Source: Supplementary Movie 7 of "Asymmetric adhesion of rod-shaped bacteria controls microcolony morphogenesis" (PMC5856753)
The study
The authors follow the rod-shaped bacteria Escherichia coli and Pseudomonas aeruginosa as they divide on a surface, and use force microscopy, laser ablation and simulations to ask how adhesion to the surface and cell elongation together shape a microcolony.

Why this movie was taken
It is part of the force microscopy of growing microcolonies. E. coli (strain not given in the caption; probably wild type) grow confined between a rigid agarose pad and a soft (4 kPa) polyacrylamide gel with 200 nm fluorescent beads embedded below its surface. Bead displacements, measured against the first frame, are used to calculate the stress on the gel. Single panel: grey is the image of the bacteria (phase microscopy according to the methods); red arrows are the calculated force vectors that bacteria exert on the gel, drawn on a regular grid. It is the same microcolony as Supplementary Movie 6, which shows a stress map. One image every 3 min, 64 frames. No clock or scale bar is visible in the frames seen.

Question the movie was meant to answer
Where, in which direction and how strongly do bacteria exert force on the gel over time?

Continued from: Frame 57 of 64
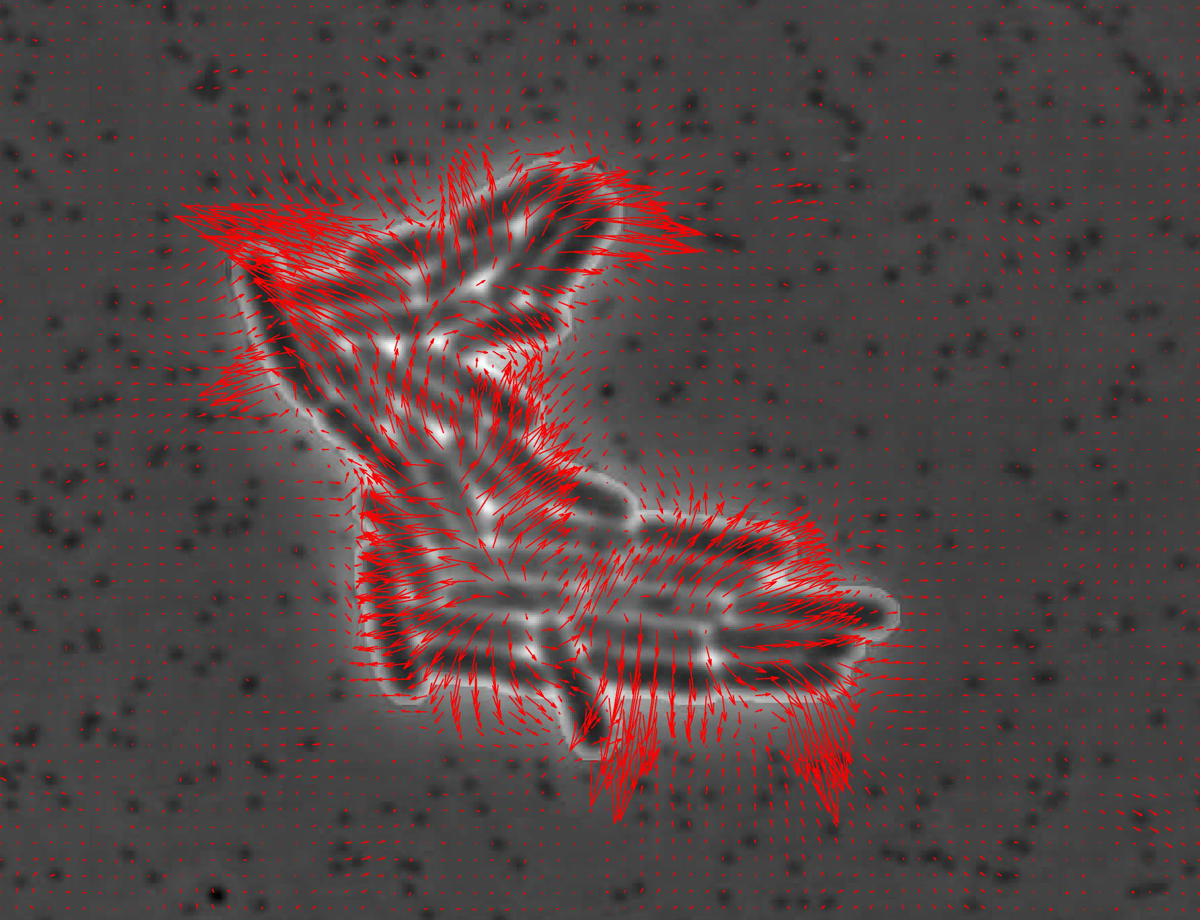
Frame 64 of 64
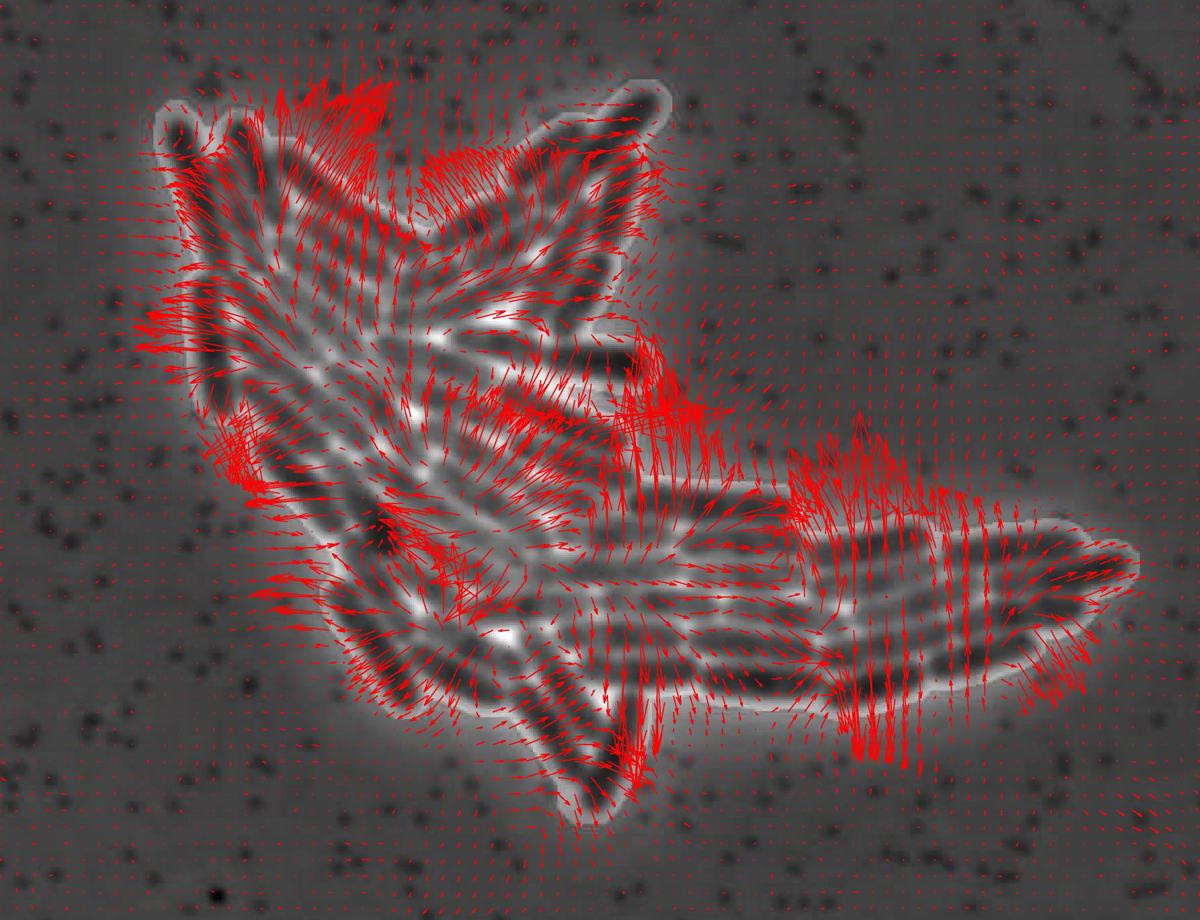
The microcolony completes most of another round of division, reaching roughly sixty to seventy cells, and becomes a set of diverging stacks instead of closing into a disk. The lower stack advances steadily along its axis, its leading pole carrying only small vectors at frame 60 and modest axial ones from frame 62, as if it slides easily. Tip-group cells fold by frame 63, notching the outer edge between two projecting corners. The expelled daughter lengthens, divides by frame 61, and its kinked outer cell folds back beside it by frame 64.

The load again partly fits compression and release. Outward vectors at the expelled cell's outer pole peak at frame 59, near 150 Pa, and halve by frame 61 as it kinks, though load flares beside it once more at frame 62. Along the widening lower stack, vectors point outward from opposite flanks, so crowding probably loads the gel sideways as well as axially.

Near the once-straight flank, one interior cell's end turns broad and unusually dark by frame 63 and stays so, with knotted vectors around it. Cells probably overlap there, perhaps starting a second layer; under agarose alone, E. coli microcolonies first escape the plane near their centre (PMC4208374). Overall, the strongest traction stays mostly peripheral, patchy and transient.

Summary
Confined E. coli turn wall growth into load on the gel when adhesion, friction or neighbours resist their elongation. The founder lengthens slowly until frame 9, then about twice as fast, one end moving more than the other. By about frame 11 its bowed flank gives the first traction clearly above noise. Constriction is visible by frame 20, and the daughters kink at their junction by frame 24. Four cells are present by frame 28 and slide side by side by frame 33; there are eight by frame 41, sixteen by frame 49, about thirty by frame 57 and sixty to seventy by frame 64. Divisions stay roughly synchronous, with colony area doubling about every nine frames between frames 17 and 33. That is about 28 min at the stated 3 min per image, but about 47 min by the clock printed on the stress movie of the same colony, which runs at 5 min per image. Fresh division sites act as hinges: files fold into stacks, the tip group fans open and one daughter is squeezed out. Outward load often builds before folding and falls afterward, consistent with growth against resistance stored as compression and released by buckling, but the first kink instead raises the load at a gripped pole. The colony ends as diverging, lobed stacks, not a disk, with a probable overlap of cells inside by frame 63.

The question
The movie answers this largely. Where: force lies under the founder's convex flank (frames 11–17), then also at old poles (frames 21–24), and later mostly in patches at poles and along the colony's edge (frames 33, 49, 64). Long vectors that reach into cell-free gel mostly start at a pole or colony edge, although a few, as at frame 41, centre just off the cells. Direction: peripheral vectors mainly point outward, both axially and sideways, with inward or opposing vectors along some flanks and inside the colony. Over time, some patches rise and fall within a few frames (37–38, 50–51, 59–61), while others stay at one spot for many frames as cells slide past. Strength has no scale on the arrows, but the stress map of the same colony reads about 55 Pa under the founder, 140 Pa at the held pole at frame 24, nearly 200 Pa at frames 41 and 49, and reaches the top of its 200 Pa scale in several later frames. All values are changes from the first frame. Several projecting poles carry little force. Adhesion cannot be separated from friction or wedging.

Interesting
First, the founder's poles exchange roles: the nearly still one later advances, and the mobile one stalls (frames 14–33). Polar grip may detach and re-form. In the paper's separate movie of isolated cells, first-cycle elongation is also one-sided. I am confident of the motion, less of the cause. Imaging labelled adhesins, or comparing adhesin-deficient mutants, with bead tracking would test this.

Second, outward load repeatedly drops as a file folds at a recent division site (frames 37–38, 44–45, 47–48). Septum separation may therefore limit how much compression a lineage can store. My confidence is moderate to low: load at the distant cap fell in the same frame as one such fold, and the first kink raised load. In the paper's one-second movie, two daughters swing out of line in under a minute, so images minutes apart miss the release itself. Marking the septum and measuring force every few seconds around many divisions would test it; cephalexin, which blocks septation, should prolong compression.

Third, one daughter is expelled almost perpendicular to its stack by frame 57, then divides and folds back. Local crowding, rather than its own adhesion, may set its orientation. Confidence is low, from one event. Ablating its neighbours before expulsion should prevent the turn.

